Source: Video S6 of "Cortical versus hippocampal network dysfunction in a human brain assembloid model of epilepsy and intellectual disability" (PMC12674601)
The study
The authors grow brain-region-specific organoids from human iPSCs and fuse them into assembloids, to ask how gain-of-function variants in SCN8A (sodium channel Nav1.6), which cause developmental and epileptic encephalopathy 13, affect cortex-like and hippocampus-like networks.

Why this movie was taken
It is one of the calcium recordings of hippocampal plus ganglionic eminence (Hc+GE) assembloids. The printed label is Mut P2: cells from patient 2, SCN8A p.V1592L. Neurons carry GCaMP7f, delivered by AAV under the synapsin promoter (shown yellow, brighter when calcium rises). Activity is spontaneous. Virus was added at days 88–95 and two-photon imaging done 14–16 days later, at 31 frames per second, over a 0.5 × 0.5 mm field (512 × 512 pixels). No scale bar is visible in the frames seen. The first and last frames show different fields and carry different author labels, so the movie appears to join separate clips. A clock is printed (0.000 in the first frame, 193.224 in the last; unit not printed, probably seconds); it may not be continuous between clips.

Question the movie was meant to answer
How is calcium activity distributed across neurons and over time in Mut P2 hippocampal assembloids?

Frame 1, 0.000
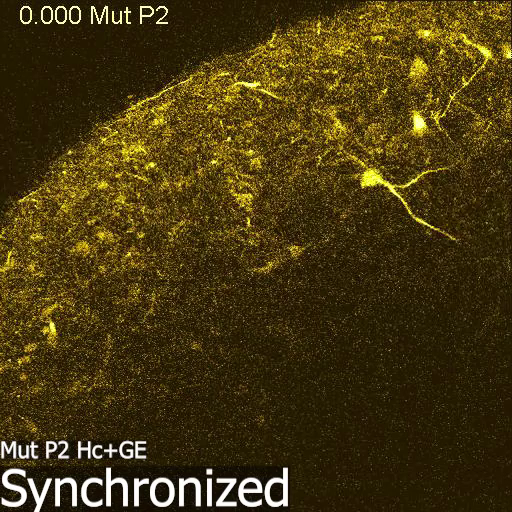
The hippocampal and ganglionic eminence parts of this fused assembloid should together supply excitatory neurons and GABAergic interneurons, so the activity of each cell depends on the balance between them. Nav1.6 channels are known from other work to cluster at the axon initial segment, where they set the threshold for firing and support repetitive spikes (PMC3809569). The gain-of-function variant V1592L should make neurons easier to excite, but its effect on the network depends on which cell types are most affected: in mice, other SCN8A gain-of-function variants push parvalbumin interneurons into depolarization block and weaken inhibition (PMC11529981). Spikes open voltage-gated calcium channels, and the calcium that enters brightens GCaMP7f in synapsin-expressing neurons. The recording therefore asks which neurons become active, and whether they do so together.

At this moment several neurons carry a strong GCaMP7f signal at once: a multipolar cell filled from soma to branches, a compact soma, a rounder soma above it, and a neuron with a long process near the top of the rim. Most other somata in the rim are fainter among a mesh of labelled processes. A single frame cannot separate high calcium from strong sensor expression, nor say whether the network is within an event or between events. The dim interior may reflect poor viral reach or light loss with depth rather than silent neurons. "Synchronized" is the authors' label; coordinated activity has yet to be seen.

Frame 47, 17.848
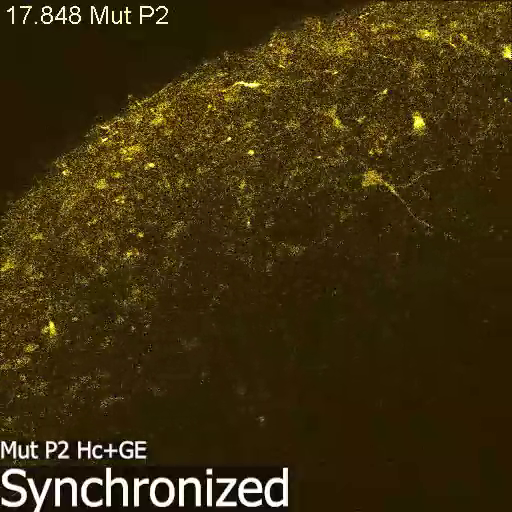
The network is clearing calcium from an event that was under way or just over when the clip began. Several cells start high and fall together: the ring-like soma in the middle of the rim and the round soma above the compact cell within about 3 to 4 s, the neuron with the long process mostly by 3 s, and the fine mesh along the rim over a similar time. The multipolar neuron is slower. Its long branch loses half its signal in about 3 s and is nearly flat by 8 to 9 s, while the soma fades for about 12 s. Thin processes have more membrane per volume, so pumps and exchangers probably empty them faster. GCaMP7f itself halves in about 0.3 s in other work in vivo (PMC10060165), so declines this slow suggest a large calcium load or firing that tapers off.

The compact soma also dims, by about a quarter over the first 8 s, so it probably shared the event while keeping a strong resting signal. That the cells rose together is unseen.

No new network-wide rise follows before 17.8 s. Single cells still fire on their own: a small cell far along the rim brightens near 11 s and again near 15 s, and a soma at the side of the field brightens at about 13 s.

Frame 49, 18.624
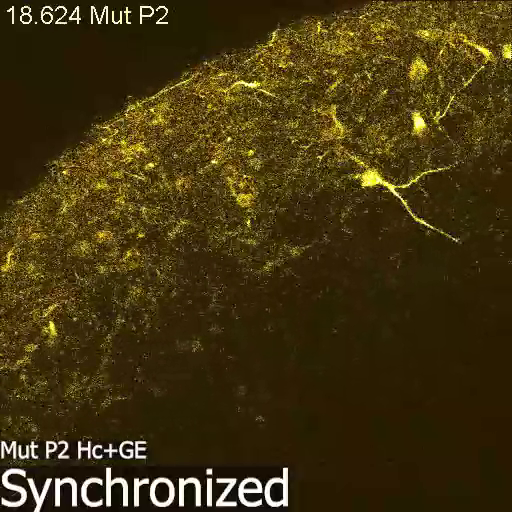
The network fires a coordinated burst, the first shared rise whose onset is seen here. Within about 0.8 s, the multipolar neuron refills with calcium from soma to branch tips, including the side branch that had nearly vanished. The neuron with the long process, the round soma, the ring-like soma and the pair of hazy somata all brighten too, as do fine processes along the rim. The compact bright soma also rises, less strikingly because it was already bright. The unlabelled interior does not change, which argues against a gain shift.

Participants are spread over several hundred micrometres, so shared synaptic drive is likely, probably recurrent glutamatergic excitation, with spikes invading the dendrites and opening calcium channels there. In networks cultured from other human cerebral organoids, blocking AMPA/kainate receptors with CNQX abolishes synchronized calcium bursts (PMC6739638). Overactive Nav1.6 could help recruit cells, but this clip has no control to test that. Which cell led, and whether interneurons took part, cannot be read here.

Much the same set of cells was high at the start, strengthening the idea of an earlier shared event. The rise is far faster than the decay that follows such events, as expected for burst firing followed by slow clearance.

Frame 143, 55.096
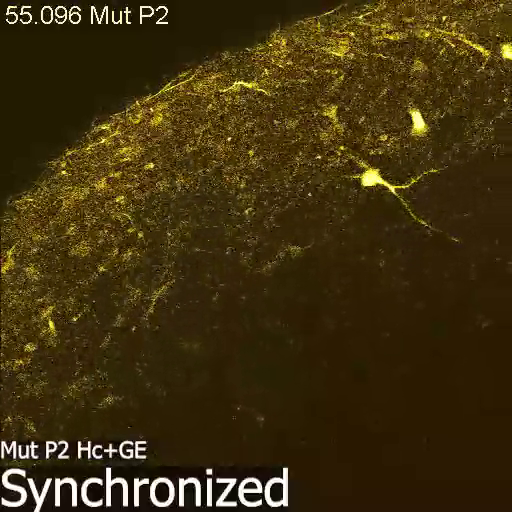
The network recovers from its burst, stays quiet for about 30 s, then fires a second burst just as broad. The multipolar neuron's branches empty largely within 6 s, while its soma drains more slowly. During the pause the compact soma fires alone, brightening at about 34 s and fading after 39 s while its neighbours stay low.

A partial event comes first. Near 46 s a small cell far along the rim and one of the hazy somata brighten within the same second although about 350 µm apart, and the multipolar neuron starts to refill about 1 s later. The long-process, round and ring-like cells do not join, so excitation spreads only partway.

From 51 to 52 s it does spread. The ring-like and round somata, the hazy pair, the compact soma, the neuron with the long process, the multipolar cell to its branch tips, and the rim mesh all rise within about 1.5 s, over an area similar to the first burst. By 55 s the ring-like and round somata have mostly cleared, while the multipolar and compact somata remain bright. Recruitment therefore looks narrow at 55 s only because fast-clearing cells have already recovered.

The pause of about 33 s may reflect synaptic depletion, potassium-driven afterhyperpolarization or inhibition. The partial event hints that excitability had returned some seconds before the full burst.

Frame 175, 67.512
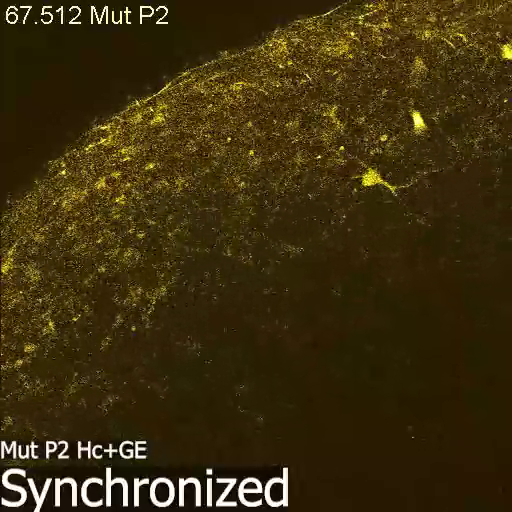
The network winds down from its second shared event, and no new burst occurs before 67.5 s. The multipolar neuron repeats its earlier sequence: its long branch is nearly gone by 58 to 59 s, the side branch dwindles more unevenly, and the soma fades slowly, still above background at 12 s. Processes near the top and along the rim, and a small cell far along the rim, dim over the same period. Such similar recovery after each event suggests that calcium extrusion and tapering spiking set its pace, while shared synaptic drive probably sets when events begin.

A few cells stay active after the network has let go. The round soma above the compact cell had nearly cleared by 55 s, then brightens again by 59 s, stays high until about 64 s, and fades. The compact soma fluctuates at a high level until about 65 s. One of the hazy somata brightens briefly near 58 s and again at 63 to 64 s, dark in between. These cells do not keep the same timing, so this is probably local or intrinsic firing outside a network event. Overactive Nav1.6 could favour such after-discharges, but nothing here tests that. The tissue does not shift sideways, so movement is an unlikely cause.

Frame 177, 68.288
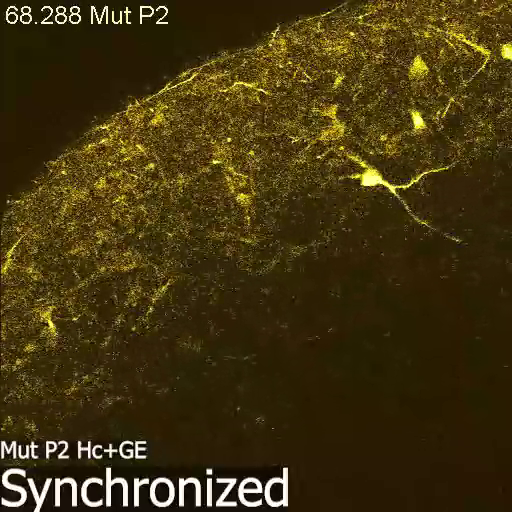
The network fires again, and this third shared event recruits cells broadly within 0.8 s. The multipolar neuron had not fully cleared its previous load, yet calcium refills its soma and both long branches almost to their tips. The neuron with the long process near the top, the round soma above the compact cell, the ring-like soma, the pair of hazy somata, and cells far along the rim all brighten too. The compact soma, already bright, rises only a little, so a gain or focus change is unlikely.

The round soma's rise with the others shows it can follow shared drive, although it had just been active outside a network event. This burst begins about 17 s after the second, compared with about 33 s between the first two, so events are not evenly timed. All three bursts reached a similar area of tissue, so the size of the preceding burst does not explain the shorter wait. The continued firing of a few cells between bursts may have helped re-ignite the network, but that is a guess. The leading cell remains unresolved.

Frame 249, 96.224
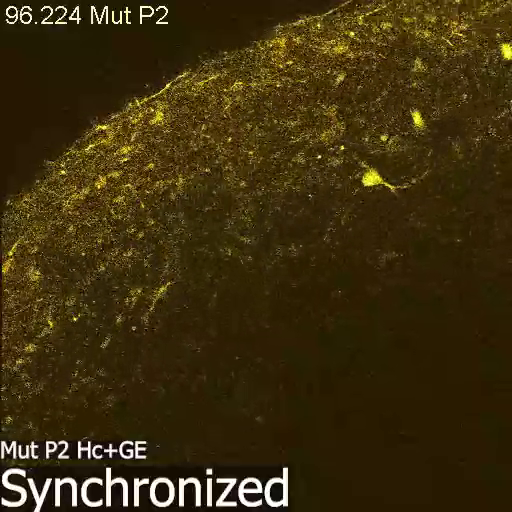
The network falls quiet after its third burst, and no new shared event appears for about 28 s. The neuron with the long process near the top loses most of its calcium by about 5 s. The multipolar neuron's long branch follows over about 6 s, leaving the soma and a faint side branch, and its soma then holds steady from about 82 to 96 s. That plateau probably reflects resting fluorescence from strong expression, though low-rate firing is possible.

Individual cells go on firing at their own times. The compact soma brightens strongly from 82 to about 90 s while the multipolar branches stay dark. The round soma flickers between 74 and 80 s and again near 86 s, one hazy soma brightens repeatedly, and a small cell far along the rim fires near 93 s. None of this spreads, so a few active cells are not enough to start a burst. The surrounding structures hold their positions, so these rises are more likely calcium than movement.

This pause already exceeds the 17 s before the third burst, although the second and third bursts were equally broad. Burst size therefore does not predict the wait here. Depletion, afterhyperpolarization or inhibition could still make the network briefly refractory, with chance setting when it ignites.

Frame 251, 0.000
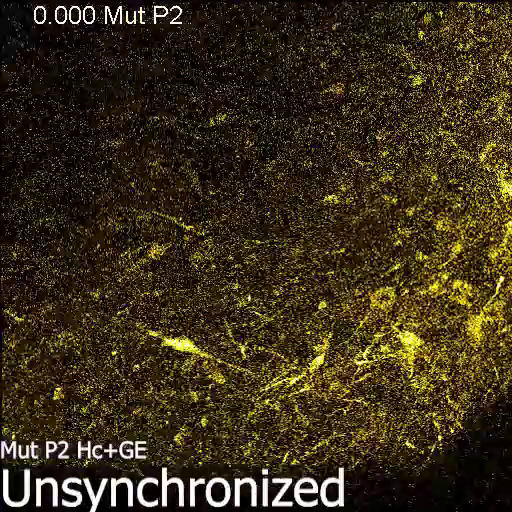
A second recording starts here, in a different field with the clock reset, so the first network has not switched state. Whether this is another assembloid or another region of the same one is unknown. In the first clip, three shared events were seen in 96 s, so any different pattern here would mean that Mut P2 tissue supports more than one network mode.

Several neurons near the tissue edge already carry GCaMP7f signal: a spindle-shaped cell with a process at each end, an elongated cell with branching processes, and a multipolar cell. A ring-like soma has a darker centre, probably because the sensor is excluded from its nucleus. Shape alone cannot identify interneurons, nor can one frame separate active calcium from strong expression.

"Unsynchronized" is the authors' label, still to be tested by whether these cells rise at different times. Weaker recurrent excitation or different inhibition could desynchronize them. The noisier background makes brightness unsafe to compare between clips.

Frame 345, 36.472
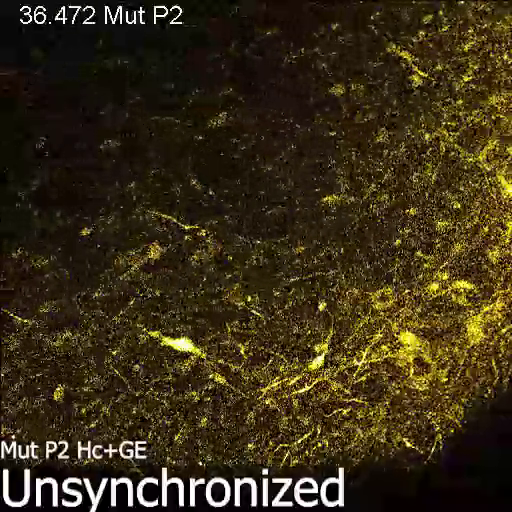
Neurons here fire one at a time instead of sharing a burst. The clearest event belongs to the spindle-shaped cell: at 30 to 31 s calcium fills its soma and both processes out to fine branches that were invisible before, including a thin branch curving into the tissue, while the multipolar and ring-like cells barely change. The branches halve in under 1 s and are nearly empty within about 3 s, while the soma takes 6 s or more. Spikes probably invaded its whole arbor, and branches that empty several times faster than those of the first clip's multipolar neuron suggest a shorter burst or smaller load.

A small interior neuron lights up at about 2 s and again at 23 s, but is dark when the spindle cell fires. The elongated cell dims over the first 10 s, then climbs gradually from about 12 to 28 s and stays high, so its rise began well before the spindle cell's discharge. A soma at the side of the field fires repeatedly, near 6, 13 and 28 s. A second interior soma fires at 12 s and again at 32 s, the latter about 1 s after the spindle cell, which may be chance.

These different times support the "unsynchronized" label. Intrinsic firing, perhaps aided by overactive Nav1.6, or local input could drive single cells while recurrent excitation is too weak, or inhibition too strong, to recruit neighbours.

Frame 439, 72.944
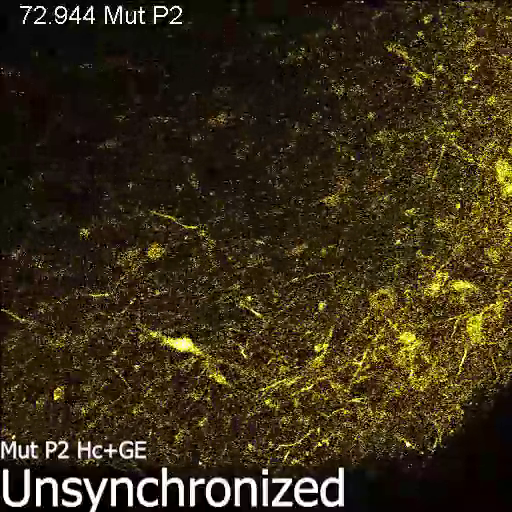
Neurons in this field keep taking turns. The spindle-shaped cell discharges again at 62 to 63 s, about 32 s after its first event: its soma, both processes and all its fine branches fill with calcium, and the branches are nearly empty about 3 s later. The multipolar and ring-like cells do not respond, so even a discharge that invades a whole arbor fails to start a burst.

Other cells follow their own timing. The small interior neuron fires three times, near 47, 54 and 59 s, dimming partly between events, and is fading when the spindle cell discharges. A second interior soma lights up from about 54 s, close to the second of these. At 67 s an oval interior soma brightens for about 2 s, while a compact rim soma hundreds of micrometres away rises slightly; one coincidence does not show a connection.

The elongated cell slowly loses its calcium signal, bright until about 45 s and low by 62 s apart from a modest rebound near 68 s. This supports its earlier high signal being active calcium, with firing that tapers off or slow clearance.

Activity thus stays confined to single cells or tiny groups, as expected if excitation fails to spread.

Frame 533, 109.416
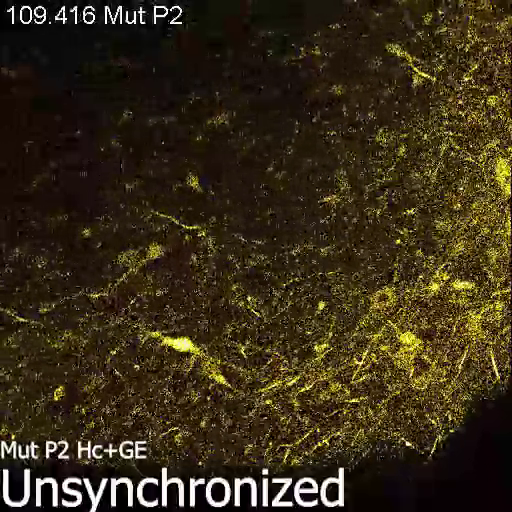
The spindle-shaped neuron discharges a third time, at about 88 s, roughly 25 s after the last, and again the network does not follow. Calcium fills its soma, both processes and the fine branches; the branches empty within about 2 s, while the soma is still dimming at 91 to 93 s. Three whole-arbor discharges at intervals of 32 and 25 s suggest a slow, repeating drive. Intrinsic pacemaking, which overactive Nav1.6 could favour, or periodic local input would both fit.

The small interior neuron, well inside the spindle cell, fires on a different schedule, brightening at 76 s and again at 104 s, and is dark when the spindle cell discharges. The two cells therefore do not share one driver. The multipolar and ring-like cells show no transients, only a slow fade that may be bleaching, so their signal may be largely resting sensor fluorescence.

One rim neuron dims between about 80 and 88 s and stays lower, which could be falling calcium or a small change in depth. No burst crosses the field, so excitation continues to stay within single cells.

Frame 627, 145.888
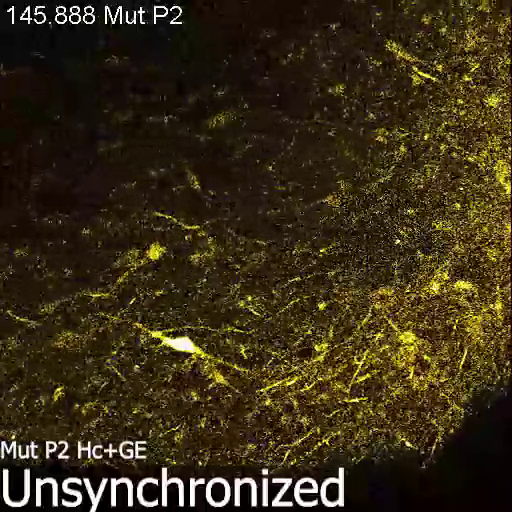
The spindle-shaped neuron fires three times in this stretch, at about 111, 133 and 144 s, so it is a repeating discharger rather than a cell that wakes after long silence. Each time calcium fills its soma, both processes and the thin branches, and the branches are nearly empty within about 3 s. The waits were about 23, 22 and 11 s, so the last came sooner. Intrinsic burst firing, which overactive Nav1.6 could favour, or repeated local input would fit; the movie cannot separate them.

The multipolar and ring-like cells do not follow. The small interior neuron fires at 116 s and weakly at 142 s, and the oval soma at about 130 s, all off the spindle cell's beat. At 144 s, however, a small group becomes active together: within a second of the spindle cell's third discharge, the small soma at the end of the long inner process brightens along with that process, another interior soma brightens, and a compact rim soma starts to rise about 1.5 s after the discharge began. This may be brief local coupling or chance. Most of the field stays quiet, so even the closest approach to shared activity here spreads to only a few cells, which strengthens the case for weak spread of excitation or effective inhibition.

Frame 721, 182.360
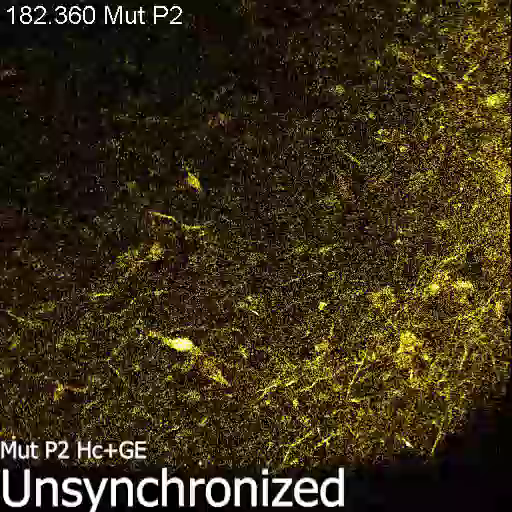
The spindle-shaped neuron recovers, then discharges again at about 168 s, still without recruiting the field. Calcium fills the soma, both processes and the thin curving branch as fully as before, and the branches are almost empty by 170 s. The wait since its last discharge, about 25 s, is back in the range of its earlier intervals, so the short 11 s gap before was not the start of a lasting rise in rate.

The small soma at the end of the long inner process dims after 147 s and does not brighten clearly at 168 s, so its earlier coincidence with the spindle cell looks more like chance or unreliable coupling. A neighbouring oval soma fires at about 173 s instead, and the small interior neuron at 182 s, once the spindle cell has quieted.

The compact rim soma behaves differently from all of these. It reaches full brightness by about 147 s and stays bright, declining only slowly through 182 s. Sustained firing, failing calcium clearance or a slight change in depth could each explain this; its neighbours do not change with it, which makes a depth change less likely. The multipolar cell stays nearly steady, so excitation still fails to spread.

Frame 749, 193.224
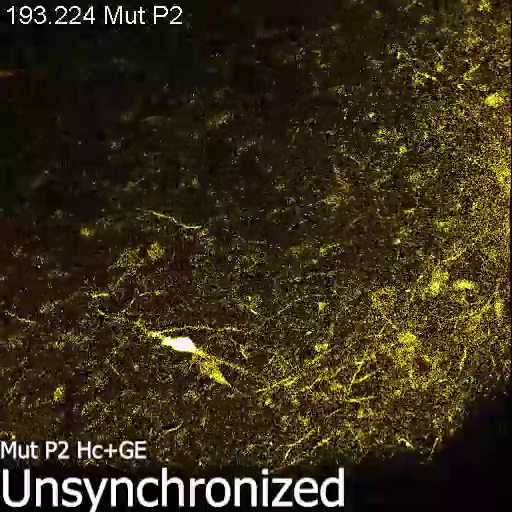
The spindle-shaped neuron discharges twice more, starting near 183 and 191.7 s, about 9 s apart, and the field still does not join in. At 184 s calcium fills its soma, both processes and a long thin branch curving into the tissue. The branch is largely empty by 185.5 s and the soma dims through 190 s. The same arbor refills by 192 s and is draining again at 193 s. This repeated pattern fits spikes invading the whole cell better than calcium confined to one synaptic site. These bring its discharges in this clip to nine, and the last waits, about 15 and 9 s, are among the shortest, so its excitability or its local input may be rising.

Two thin processes nearer the tissue edge brighten with both discharges, as they did at every earlier one. They lie beyond the end of the spindle cell's process on that side and brighten and empty on its schedule, so they probably belong to its own arbor rather than to a partner.

The small interior neuron, which had fired at 182 s, fades by about 186 s, and the multipolar cell stays steady. Mut P2 tissue thus shows both shared bursts and independent firing, but this recording alone cannot attribute either to Nav1.6.

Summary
Hippocampal excitatory neurons and ganglionic eminence interneurons should together set how firing spreads; spikes admit calcium, which brightens GCaMP7f. This movie shows two modes in separate fields.

In the first field, neurons start at the end of a shared event (0 s) and clear their calcium over 3 to 12 s. Cells up to hundreds of micrometres apart then rise together at 18.6, 52 and 68.3 s, each time within about 1.5 s or less and over a similar area. A partial event at about 46 s involves only a few cells. Shared recurrent excitation is the likely drive. Branches empty before somata, and no burst follows to 96 s, although the compact soma and a few others fire alone between bursts.

In the second field, cells fire at different times. A spindle-shaped neuron fills its soma and whole arbor nine times, at about 31, 63, 88, 111, 133, 144, 168, 184 and 192 s, while most neighbours do not follow. A small interior neuron fires about ten times on its own schedule. Only at 144 s do a few cells become active together. Weak spread of excitation or effective inhibition could confine this activity. The clips cannot show how Nav1.6 contributes.

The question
The movie answers this well for these two fields. Calcium activity in Mut P2 tissue can be shared or independent. In the first field, the multipolar, long-process, round and ring-like cells and the rim mesh rise together in all three bursts, most clearly from 17.8 to 18.6 s and from 67.5 to 68.3 s; the compact soma joins but also fires alone at 34 to 39 and 82 to 90 s. In the second field, activity is sparse and staggered, and no field-wide rise occurs in 193 s. The movie does not show how common each mode is, which cell types lead, or whether V1592L causes either. The study's isogenic control for patient 1 (Video S4) also contains both modes: three field-wide bursts in 193 s in one field and none in the other. Having both modes is therefore not specific to mutant tissue. Differences in rate or strength cannot be judged from selected clips, and the control belongs to another patient.

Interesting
1. The first field's multipolar branch takes about 2 to 3 s to lose half its calcium signal after a burst, whereas the spindle cell's branches take about 1 s or less. Longer firing in a network burst, cell type or calcium buffering could explain this. The difference is clear, its cause uncertain; soma times are harder to compare because the brightest somata are clipped. Patch recording during imaging, with later interneuron staining, would test it.

2. Burst size does not predict the next pause: equally broad bursts were followed by 33, 17 and more than 28 s of quiet. A brief refractory period followed by chance ignition would fit, and the partial event at 46 s shows that excitation can start and fail to spread. Confidence is low with so few intervals. Long recordings before and after blocking GABA or AMPA receptors would help; in other human organoid-derived networks, CNQX abolishes synchronized bursts (PMC6739638).

3. The spindle cell discharges every 9 to 32 s, with shorter waits late on, and barely recruits its neighbours. It could be an intrinsic pacemaker or follow an unseen input. The repetition is clear, the drive unknown. Synaptic blockers would separate the two, and a selective Nav1.6 inhibitor, alongside corrected isogenic cells from this patient, would test the channel's part. Dye filling would confirm that the processes nearer the tissue edge belong to this cell, as their shared timing suggests.

